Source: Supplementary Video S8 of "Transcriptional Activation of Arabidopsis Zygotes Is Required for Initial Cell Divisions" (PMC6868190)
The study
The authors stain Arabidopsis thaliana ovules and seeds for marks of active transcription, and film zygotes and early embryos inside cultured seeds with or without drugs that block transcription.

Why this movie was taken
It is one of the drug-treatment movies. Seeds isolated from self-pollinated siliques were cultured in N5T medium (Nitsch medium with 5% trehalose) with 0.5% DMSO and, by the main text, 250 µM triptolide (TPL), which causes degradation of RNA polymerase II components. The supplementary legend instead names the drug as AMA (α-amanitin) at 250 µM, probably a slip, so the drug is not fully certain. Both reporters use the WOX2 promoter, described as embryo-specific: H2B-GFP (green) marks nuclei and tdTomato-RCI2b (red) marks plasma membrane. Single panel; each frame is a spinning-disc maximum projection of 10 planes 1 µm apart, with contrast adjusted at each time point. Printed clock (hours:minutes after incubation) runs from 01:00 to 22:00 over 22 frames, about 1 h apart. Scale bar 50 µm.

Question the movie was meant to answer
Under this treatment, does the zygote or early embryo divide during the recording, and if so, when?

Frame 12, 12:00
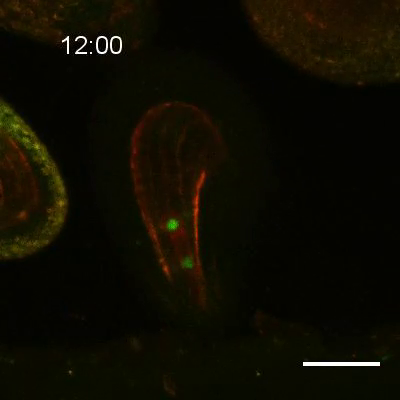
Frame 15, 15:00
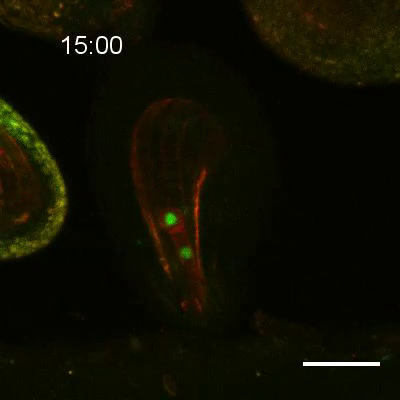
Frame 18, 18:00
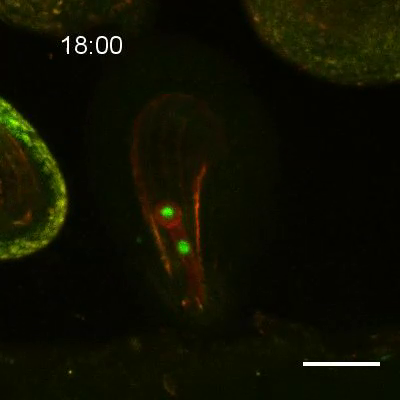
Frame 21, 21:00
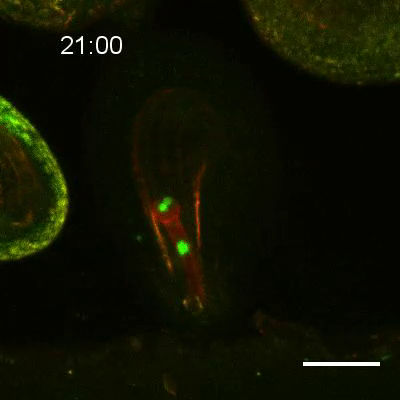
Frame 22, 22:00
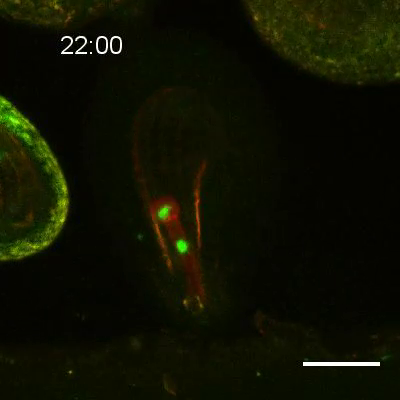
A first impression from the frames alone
Apical nucleus becomes two touching lobes at 21:00, then one elongated mass at 22:00: possible failed or restituted mitosis. Seen: a rounded nucleus at 20:00, two unequal touching lobes shifted apically at 21:00, and a single elongated oblique mass at 22:00 moved back inside the membrane sphere, with no internal wall resolved. Inference: chromatin that began to separate and then re-merged, or daughters left in one undivided cell, would be a more informative outcome than simple arrest, giving a polyploid or binucleate cell. The alternatives are a normal late longitudinal division overlapping along the viewing axis, a deformed interphase nucleus, or movement during the stack.

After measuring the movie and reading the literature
Odd embryo nucleus is probably a late division
In one drug-treated Arabidopsis embryo the upper cell's nucleus becomes two touching blobs and then one long blob, which is probably a late normal division seen at an awkward angle, because an untreated embryo in the same paper shows the same sequence, although the movie stops too early to prove it.

The decisive tests, the original z-planes and later frames, cannot be run here, and one measurement goes against my reading: at 22:00 the nucleus fits one body nearly as well as two.

The shape change is real. The apical nucleus is nearly round in 15 of 15 frames (aspect ratio 1.02-1.22), then 1.81 at 21:00 and 1.46 at 22:00 on the same axis. At 21:00 a two-body model cuts the error to 0.68 of the one-body error, which does not happen in 14 of 14 frames of the undivided zygote nucleus in S6 (0.86-1.05); clearly resolved daughters in S10 give 0.37-0.43. The nucleus shifts about 3.5 µm apically and back, while the seed wall and the cell edge barely move.

Elongation alone means little, because the S6 nucleus reaches 2.07 without dividing. The useful comparison is untreated S3. After condensing at about 01:30, its apical nucleus looks like one mass until about 06:00, then two overlapping lobes, then four bodies at 09:00. The two-body fit fails on that known pair too (0.87-0.99), so the 22:00 fit cannot show that the chromatin re-fused. The order that caught the first reader's eye, lobes then one mass, also occurs in S3: one sister pair is two lobes at 09:00-10:00 and one oblong mass at 10:30-11:00. That is one pair, by eye, in saturated green. S10 daughters did not re-merge in 3 of 3 frames, and S5 shows a merged mass whose division I infer.

Seen: a two-lobed, then elongated apical nucleus in one embryo. Inferred: a late, otherwise normal division about 15 h after the first, with daughters overlapping in depth (about 0.70). The 15 h equals the paper's median for 250 µM TPL, which is weak support, since the paper does not say how it scored this embryo. A deformed interphase nucleus (0.15) and a failed mitosis (0.10) stay open. The cause, cytokinesis and any drug effect on shape are untested.

The source prints this embryo as its delayed example, including the 22:00 mass, without comment; its video legend (AMA, arrested) disagrees. Real multinucleate embryo cells are known from cytokinesis mutants, with enlarged cells and polyploid nuclei. Nothing new is established here; the claim covers one nucleus.

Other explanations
1. Interphase nucleus deformed while moving, no division (about 0.15). For: moved and returned relative to the cell; S6 single nucleus reaches AR 2.07; 22:00 fits one body; green flat. Against: two-lobe ratio 0.68 at 21:00 is not reached in 14 of 14 S6 frames; the apical nucleus had been round for 15 of 15 frames. S6 is a different cell (a zygote) in 500 µM TPL, so an imperfect null.
2. Failed or restituted mitosis, or a binucleate cell (about 0.10). For: lobes then one mass; no wall certain. Against: same order in one untreated S3 sister pair; nothing measured requires re-fusion.
3. Motion during the stack giving a double image (about 0.05). For: one-frame jump. Against: basal nucleus and seed wall neither doubled nor shifted; same axis still elongated at 22:00.

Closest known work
PMC6868190 (source, opened): same embryo, delayed division, Fig. 3f; nuclear shape not discussed. PMC4712874 (opened in passages): Arabidopsis cytokinesis mutants with abnormally large embryo cells holding multiple, often polyploid nuclei; a real version of the proposed outcome, but genetic, in fixed cleared seeds, and stable rather than a two-frame shape. PMC10095797, PMC7070050, PMC13062709: titles/abstracts only, not opened. Searches for transcription block with failed plant mitosis returned no match among those shown. Left as new: nothing established, only an unresolved shape change in one nucleus.

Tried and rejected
Green per lobe as DNA content: rejected (contrast reset per time point, projection). New wall in red: inconclusive. Aspect ratio as proof of division: rejected after S6's undivided nucleus reached 2.07. Two-Gaussian fit at 22:00: does not favour two bodies. Two-Gaussian fit in S3 frames 2-14: ratio 0.87-0.99, so it fails on this known overlapping case; it can miss a real pair, and a negative is not evidence of one nucleus. S5 ratios 0.81-0.95 likewise overlap the null. S7 nucleus tracking: lost in autofluorescence, discarded. Drift and repeated frames: excluded.

